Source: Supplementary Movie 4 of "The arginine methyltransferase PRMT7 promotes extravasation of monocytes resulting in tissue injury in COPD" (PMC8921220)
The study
The authors study chronic obstructive pulmonary disease (COPD) in patient samples, mice and cell lines. One part tests how substances released by macrophages affect lung alveolar epithelial type 2 (AT2) cells.

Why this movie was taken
It is one of four live-cell movies of MLE12 cells, a mouse AT2 line. Here the cells receive conditioned medium from control macrophages (RAW264.7 mouse line, not polarized). The companion movies use medium from pro-inflammatory (IFNγ + LPS) macrophages, medium from anti-inflammatory (IL4) macrophages, or RSL3, a GPX4 inhibitor. Propidium iodide (PI, 1 µg/ml, shown orange) is in the medium; it is normally kept out of cells with an intact membrane and stains the nucleic acids of cells that have lost membrane integrity, so it is used to mark dead cells. Single panel, PI fluorescence, 20x air objective, 37 °C and 5% CO2. The on-screen label says the treatment is followed over 24 h; the frame interval is not stated and the frames shown have no clock or scale bar.

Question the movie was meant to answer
Do AT2 cells take up PI in medium from control macrophages, and if so, when and how many?

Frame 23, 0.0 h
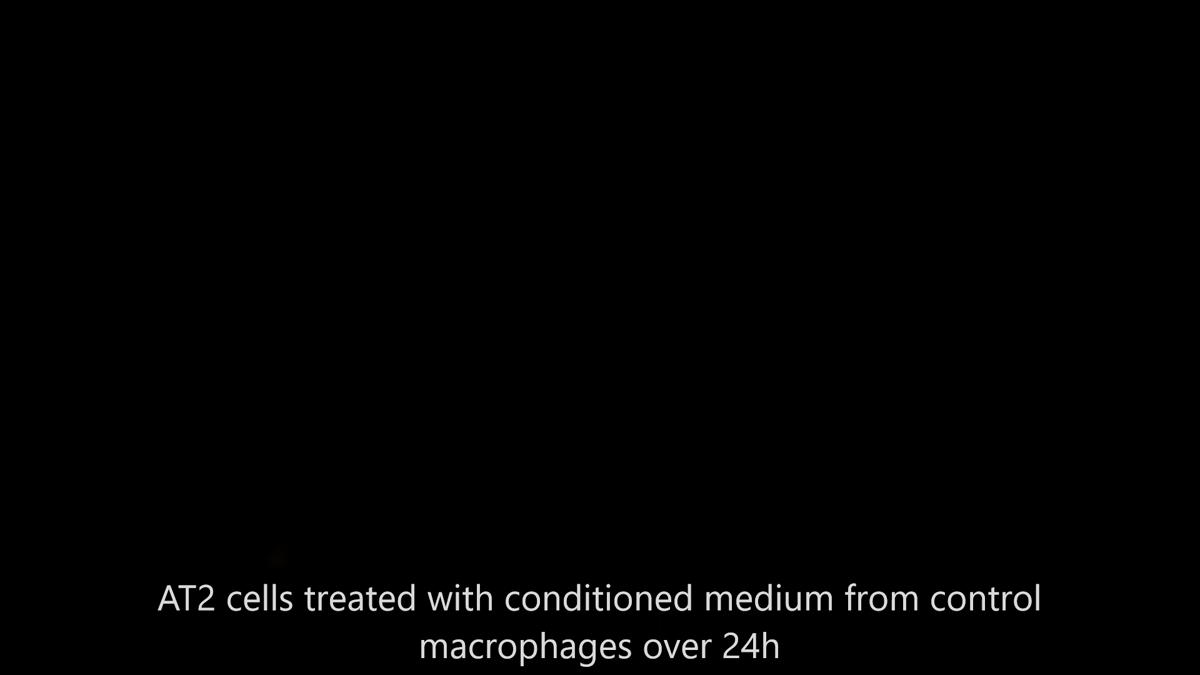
The system is a culture of MLE12 cells, a mouse line standing in for alveolar type 2 cells, the lung epithelial cells that make surfactant and renew the alveolar lining. In the lung they live beside macrophages, whose secreted cytokines, lipids and other products can support or injure them. Here only those products are present: the cells receive medium conditioned by unpolarized RAW264.7 macrophages, the baseline against which the inflammatory, IL4 and RSL3 movies can be judged. An intact plasma membrane keeps out propidium iodide, a charged dye. Once the membrane fails, by any route, the dye enters, binds DNA and RNA and brightens strongly. PI therefore reports loss of membrane integrity, but not whether a cell died by ferroptosis, another necrotic route or late apoptosis.

At this point no cell shows clear PI uptake, which fits a culture with intact membranes. Living cells are invisible in this channel, so the dark field cannot tell us how many are present or how healthy they are. The one barely detectable smudge just above the caption is absent from the first few images and has only just appeared, so it is probably a cell starting to admit traces of dye rather than old debris, although something drifting into focus could look the same. Several images precede this one and none holds a bright cell, so the culture has probably already stayed closed to PI for about an hour.

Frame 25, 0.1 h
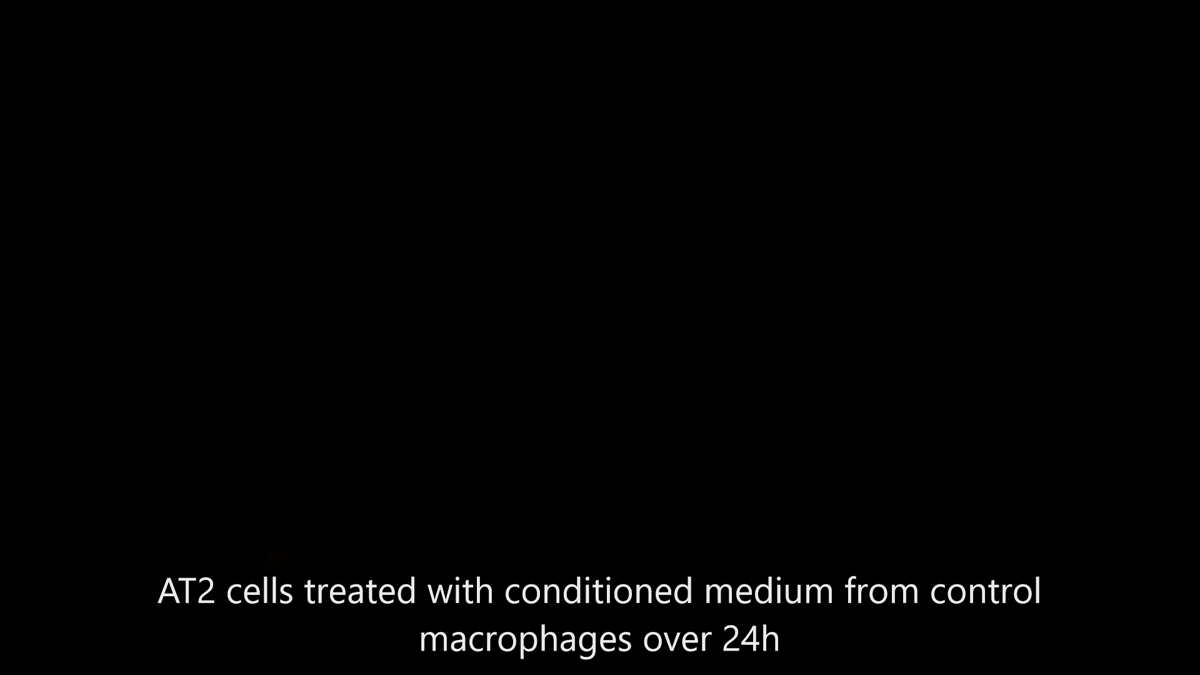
The MLE12 cells show no clear PI uptake over these first minutes, so there is no sign that the macrophage medium ruptured membranes at once, as a detergent-like or osmotic shock might. That is as expected: secreted factors that kill usually act through receptor signalling, altered gene expression or accumulating oxidative damage, which in other cells generally takes hours. Slower responses of that kind could already have begun here without showing, because PI reports only the final membrane failure.

The faint smudge above the caption persists and becomes very slightly stronger. It is far too dim for an open cell, whose nucleic acids would normally fill with dye within minutes. A cell with a slightly leaky membrane is the likelier reading, though an object at the limit of detection drifting toward focus could do the same.

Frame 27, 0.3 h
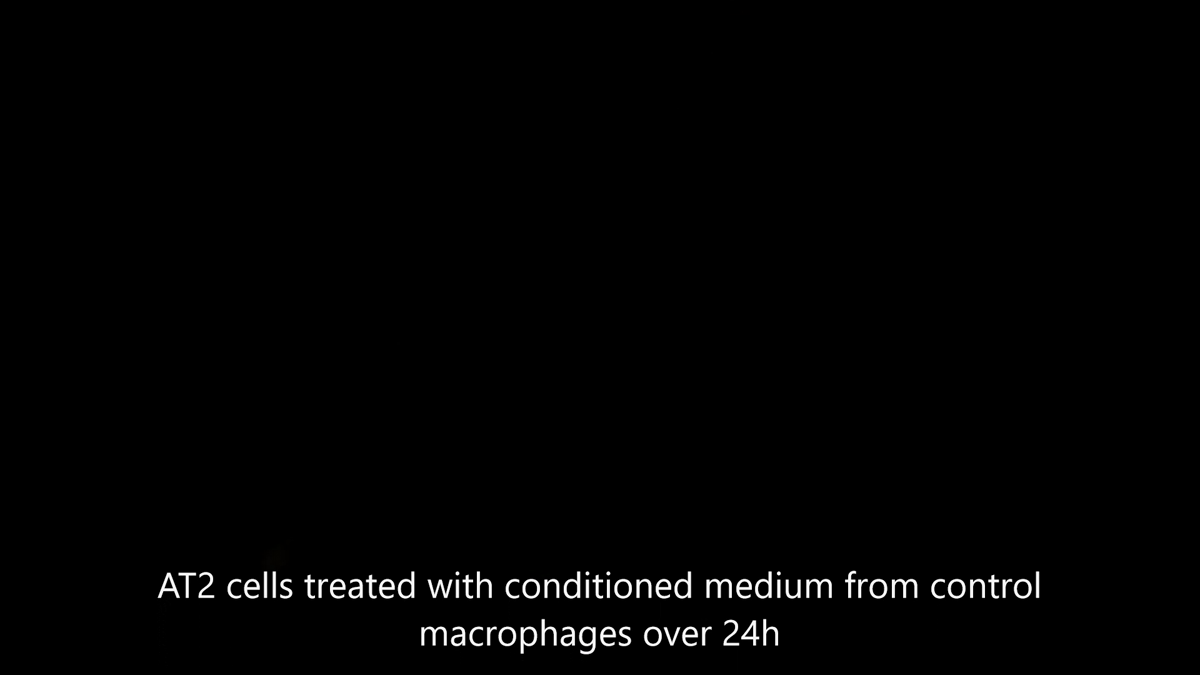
The MLE12 cells show no change, and none could be expected: this is the same image as at 0.1 h, held on screen while the caption slides in, so no culture time has passed. The faint smudge has neither flickered nor faded. The frame therefore adds nothing about how the cells respond to the macrophage products; the starting state remains a culture with no PI-bright cell, against which later uptake can be counted.

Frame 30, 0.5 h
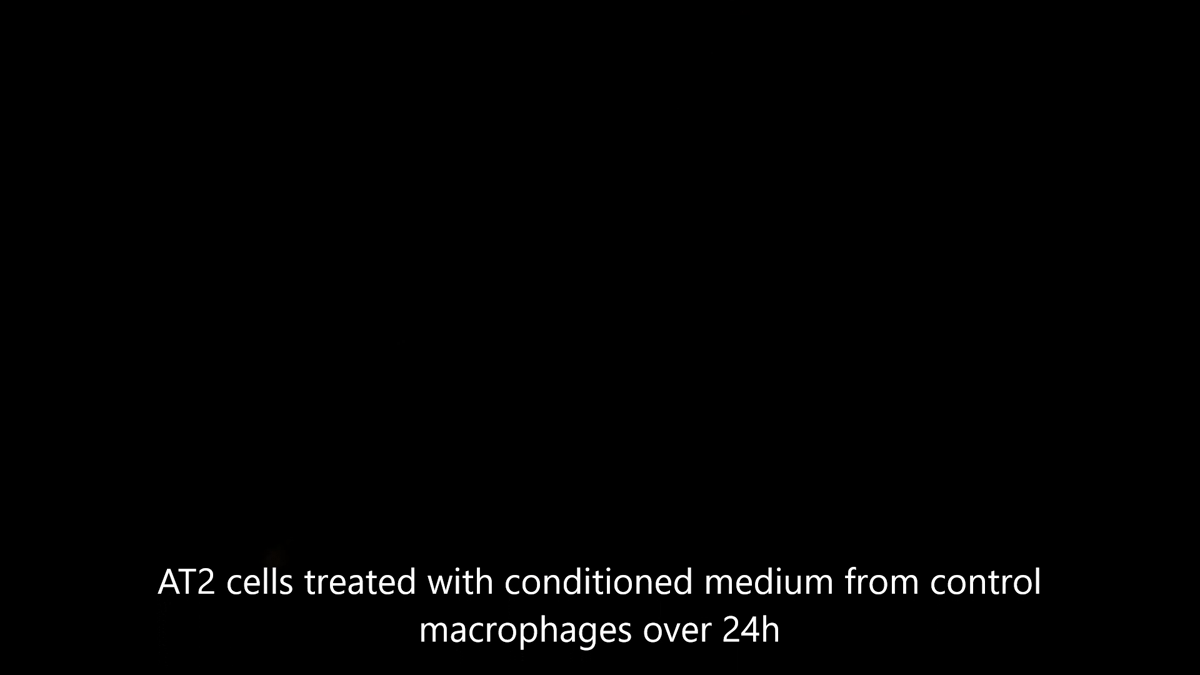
The MLE12 cells still keep PI out, with no cell brightly stained, and this is now a genuinely new image, so some real culture time has passed without a membrane failing completely. Any receptor signalling or metabolic response to the macrophage products would be invisible here until that happened.

The one faint smudge above the caption has strengthened by roughly a third since 0.1 h, its third small rise in a row. Steady growth at one place favours a cell slowly admitting dye over inert debris. The signal is still so weak, at the limit of what the recording can show, that the trend should be trusted more than its size.

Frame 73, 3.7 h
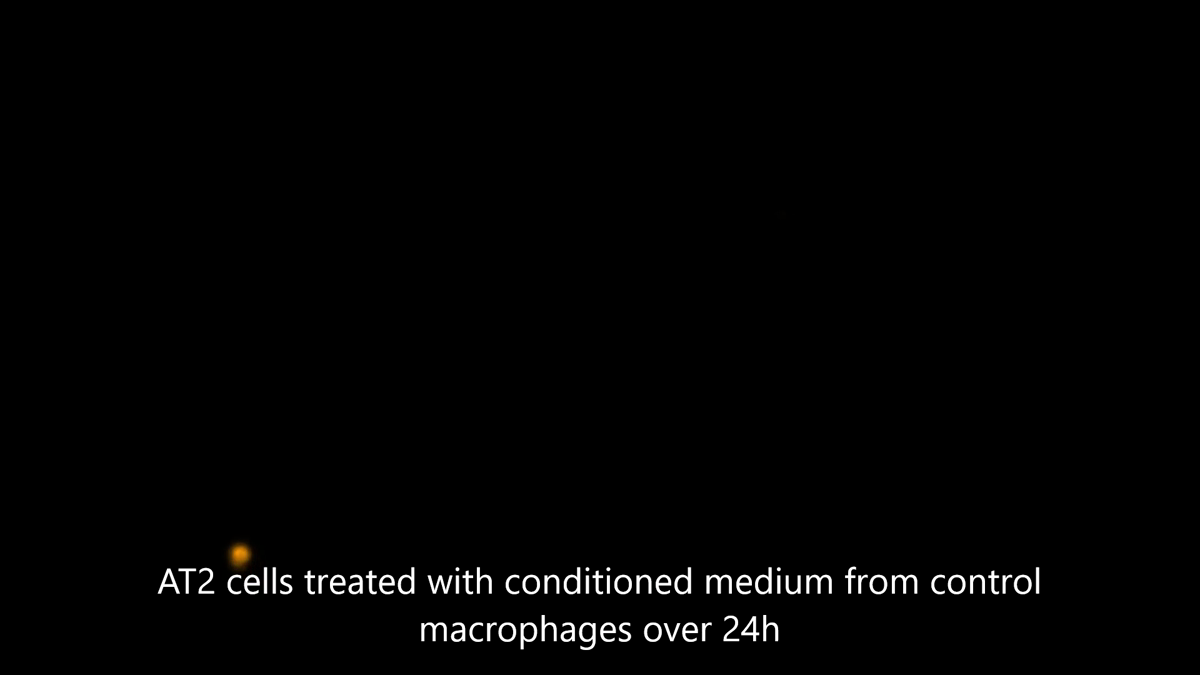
One cell now takes up PI strongly, the first clear loss of membrane integrity in this culture. It goes from barely detectable to bright between two successive images, at about 1.9 h, then stays bright. This abrupt, sustained rise fits PI rushing through a failed membrane and binding nucleic acids; the compact, round signal is probably mostly its nucleus.

The cell opens where the faint smudge lay, so the smudge was almost certainly this cell, admitting traces of dye for more than an hour before its membrane gave way. The smudge seemed to vanish at about 1 h only because it moved behind the caption letters; between them it stayed as strong as before. That history makes an already dead cell floating into focus unlikely.

The PI-positive cell then shifts by about two of its diameters, perhaps because it has loosened and is being pushed by neighbours or fluid; with no second clear landmark, stage drift cannot be excluded. No other cell clearly becomes permeable, so this looks like isolated death, possibly ordinary culture turnover, rather than a synchronous response to the macrophage medium.

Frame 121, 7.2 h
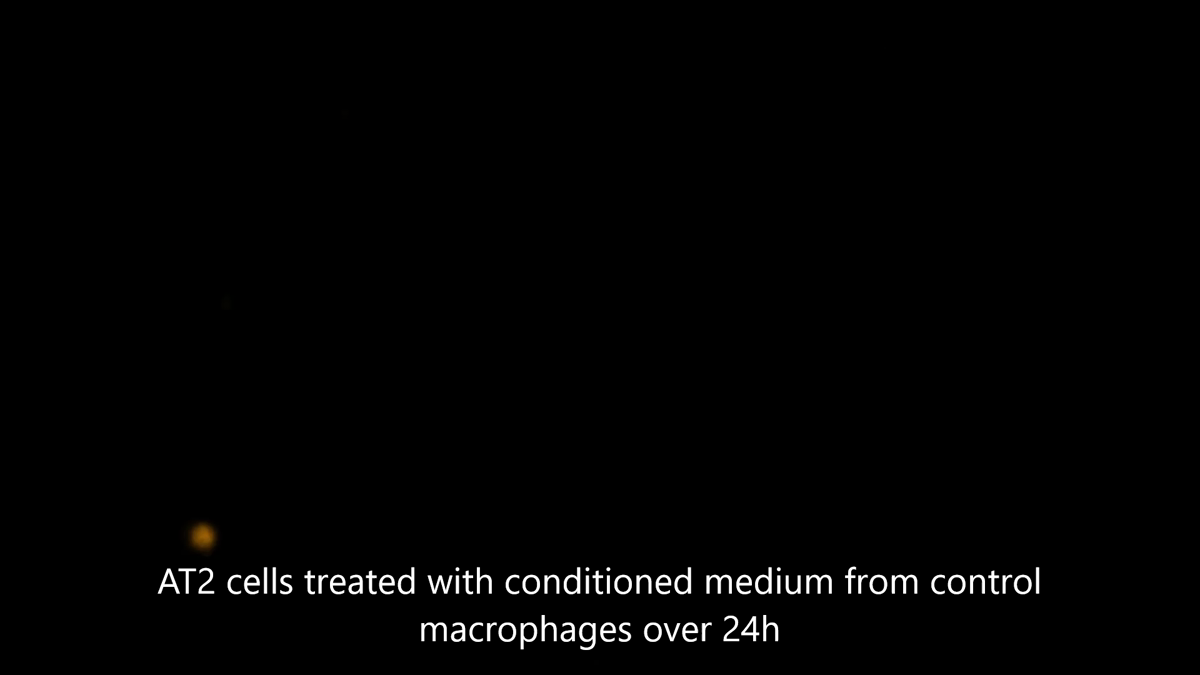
The MLE12 culture still shows one clear death: over roughly three and a half more hours, no second cell takes up PI strongly. The other cells in view, however many there are, have kept their membranes closed to the dye, so the earlier death has not spread to neighbours. Three barely visible specks in the upper left, at 7.2 h, are too faint to count as deaths.

The dead cell keeps moving in one direction, by nearly two of its diameters, quickly until about 5 h and then slowly. A permeable cell cannot crawl, so its corpse is probably carried by unseen living neighbours or by fluid; uniform stage drift remains possible without a second landmark.

Its PI signal also becomes broader and softer. The peak falls by about a third, but the total signal falls by only about a tenth, so most of the bound dye is still there and has mainly spread out. That favours a swelling, loosening nucleus or a corpse lifting out of focus over large loss of DNA and RNA or heavy photobleaching.

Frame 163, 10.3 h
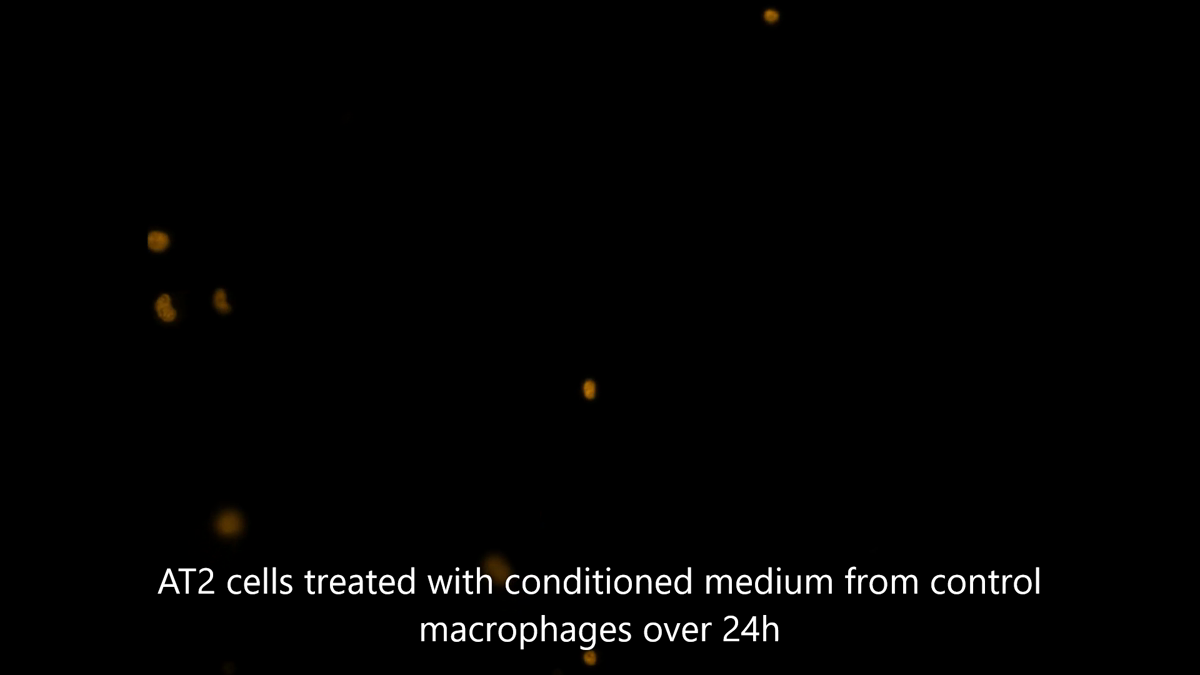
The MLE12 culture has moved from one isolated death to a run of them: about eight cells are PI-positive by 10.3 h. The deaths are staggered. Two neighbours at the left become bright between 8.2 and 8.8 h, others follow elsewhere, and a third in the left group opens at about 9.9 h. This fits cells reaching membrane failure individually after hours of delay. The left cluster could reflect a shared local stress or death spreading between neighbours; without a medium-only control, the macrophage products cannot be blamed.

Those three nuclei were faintly visible first, the last strengthening steadily for about 1.6 h, suggesting slight permeability before full rupture, though weak background fluorescence is possible. The specks dismissed at 7.2 h therefore included cells about to open. Their nuclei look mottled but unfragmented, as in many lytic deaths.

The bright body now at the centre probably did not die there. No speck preceded it, and it appears in the very image in which a body of the same size and total PI signal disappears from just above the caption, several diameters away, so it is most likely one corpse carried across. The first corpse also still moves and blurs while the sharp left nuclei barely shift, so uniform stage drift is now unlikely; loosened corpses are being transported.

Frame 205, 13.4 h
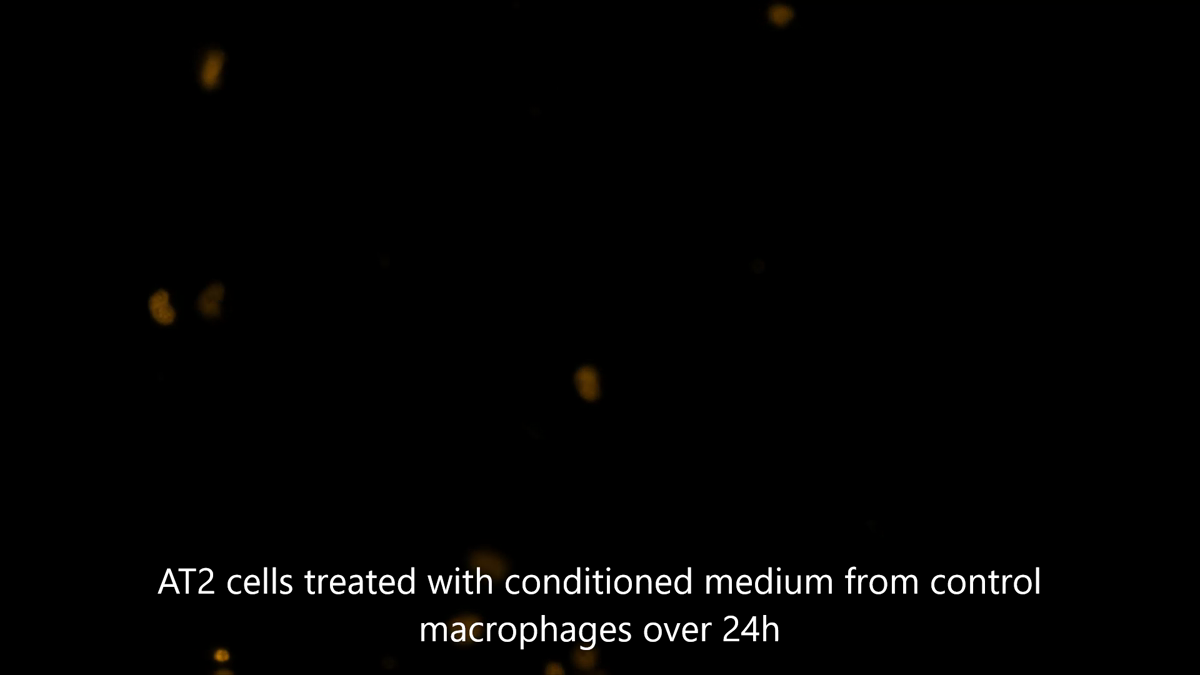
The MLE12 culture keeps losing cells at a modest, staggered rate: about eleven PI-positive bodies are now in view, against about eight at 10.3 h. Several appear near the lower edge between about 11.5 and 12.8 h. At least two lie over faint specks that strengthened first, so those cells probably opened in place; a blurred one with no speck beneath it was probably carried in. The small, bright body at lower left probably has a condensed nucleus, as in late apoptosis, but its shape alone cannot identify the death pathway.

Corpses are also moving and leaving. The blurred one at lower left vanishes by 10.8 h. The uppermost of the left group loosens at 11.0 h and is caught partway at about 11.5 h, blurred, before settling far above as an elongated body at 11.7 h; its total signal barely changes along the way, so this is one corpse in transit and not another death. The visible count is therefore not the cumulative death count.

The central body becomes two to three times larger in area, softer and dimmer in its peak, without losing total signal, and the top one broadens too. A left-group nucleus stays sharp, so a whole-field focus change is unlikely; local lifting, or swelling and chromatin loosening after lysis, could explain it.

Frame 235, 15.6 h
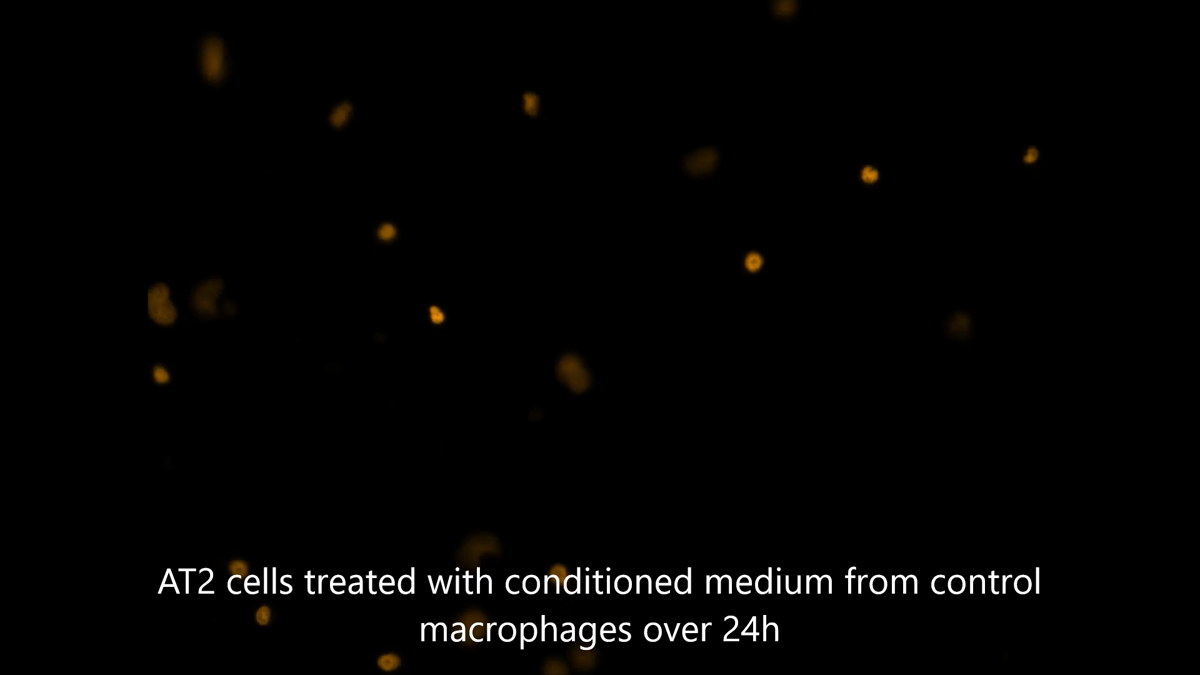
The MLE12 culture shifts from a slow trickle to a burst of PI-positive cells, with visible bodies roughly doubling to about 23. Five cells open in place within two successive images, at about 13.9 and 14.1 h, and at least three more open singly around them. Nearly all of these light up where a faint speck lay, again after slight earlier leakage or weak background fluorescence. The near-simultaneous openings could reflect a shared trigger such as medium exhaustion, but five cells are few enough for chance.

Some of the increase is corpses arriving. Two soft bodies at 13.9 h have no speck beneath them and are displaced in the next images, and a blurred one at right shows up only at the end. A bright, lobed body, also without a speck, appears at 14.8 h and jumps several diameters at about 15.4 h with its size and signal unchanged, while nuclei elsewhere hold their places; it is a loose corpse carried by fluid, not a stage shift.

Many new nuclei are clearly smaller than the earlier mottled ones, some ring-like or lobed, which suggests condensed chromatin. That alone does not mean apoptosis: in the companion RSL3 movie, where ferroptosis is the expected route, nuclei are also compact soon after opening. Several here then enlarge and dim, consistent with swelling after membrane failure or lifting. Death is therefore substantial even in control medium.

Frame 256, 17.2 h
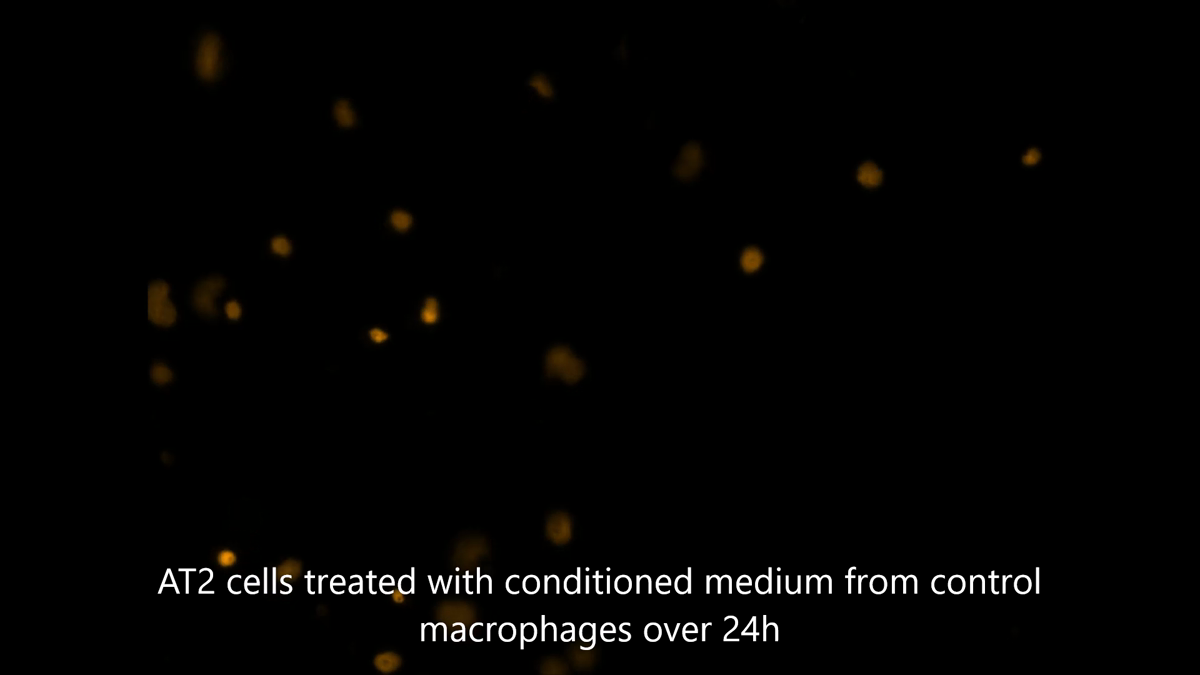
The burst subsides into single deaths, with four more MLE12 cells apparently losing membrane integrity by 16.9 h. At least three open where faint specks already lay: one beside the blurred left pair by 15.9 h, one next to the bright lobed body at 16.3 h and one within the caption at about 16.9 h. This again suggests weak leakage before full failure, but another speck below the central corpse fades without opening, so a speck does not reliably predict death.

Bodies are lost too, at the top and right edges, leaving about 25 visible. One lower-left corpse rises for several frames and vanishes as a similar body, matching it in size and signal, appears far above at 17.2 h; that body is probably the carried corpse rather than a fresh death.

The ring-like and lobed nuclei at upper right broaden, soften and dim over about an hour, while a newly opened nucleus stays compact and sharp. Since focus over the whole field looks stable, this probably reflects chromatin loosening or swelling after rupture, or local lifting. The compact stage may therefore be an early phase of being PI-positive, so small size says more about time since opening than about the death route.

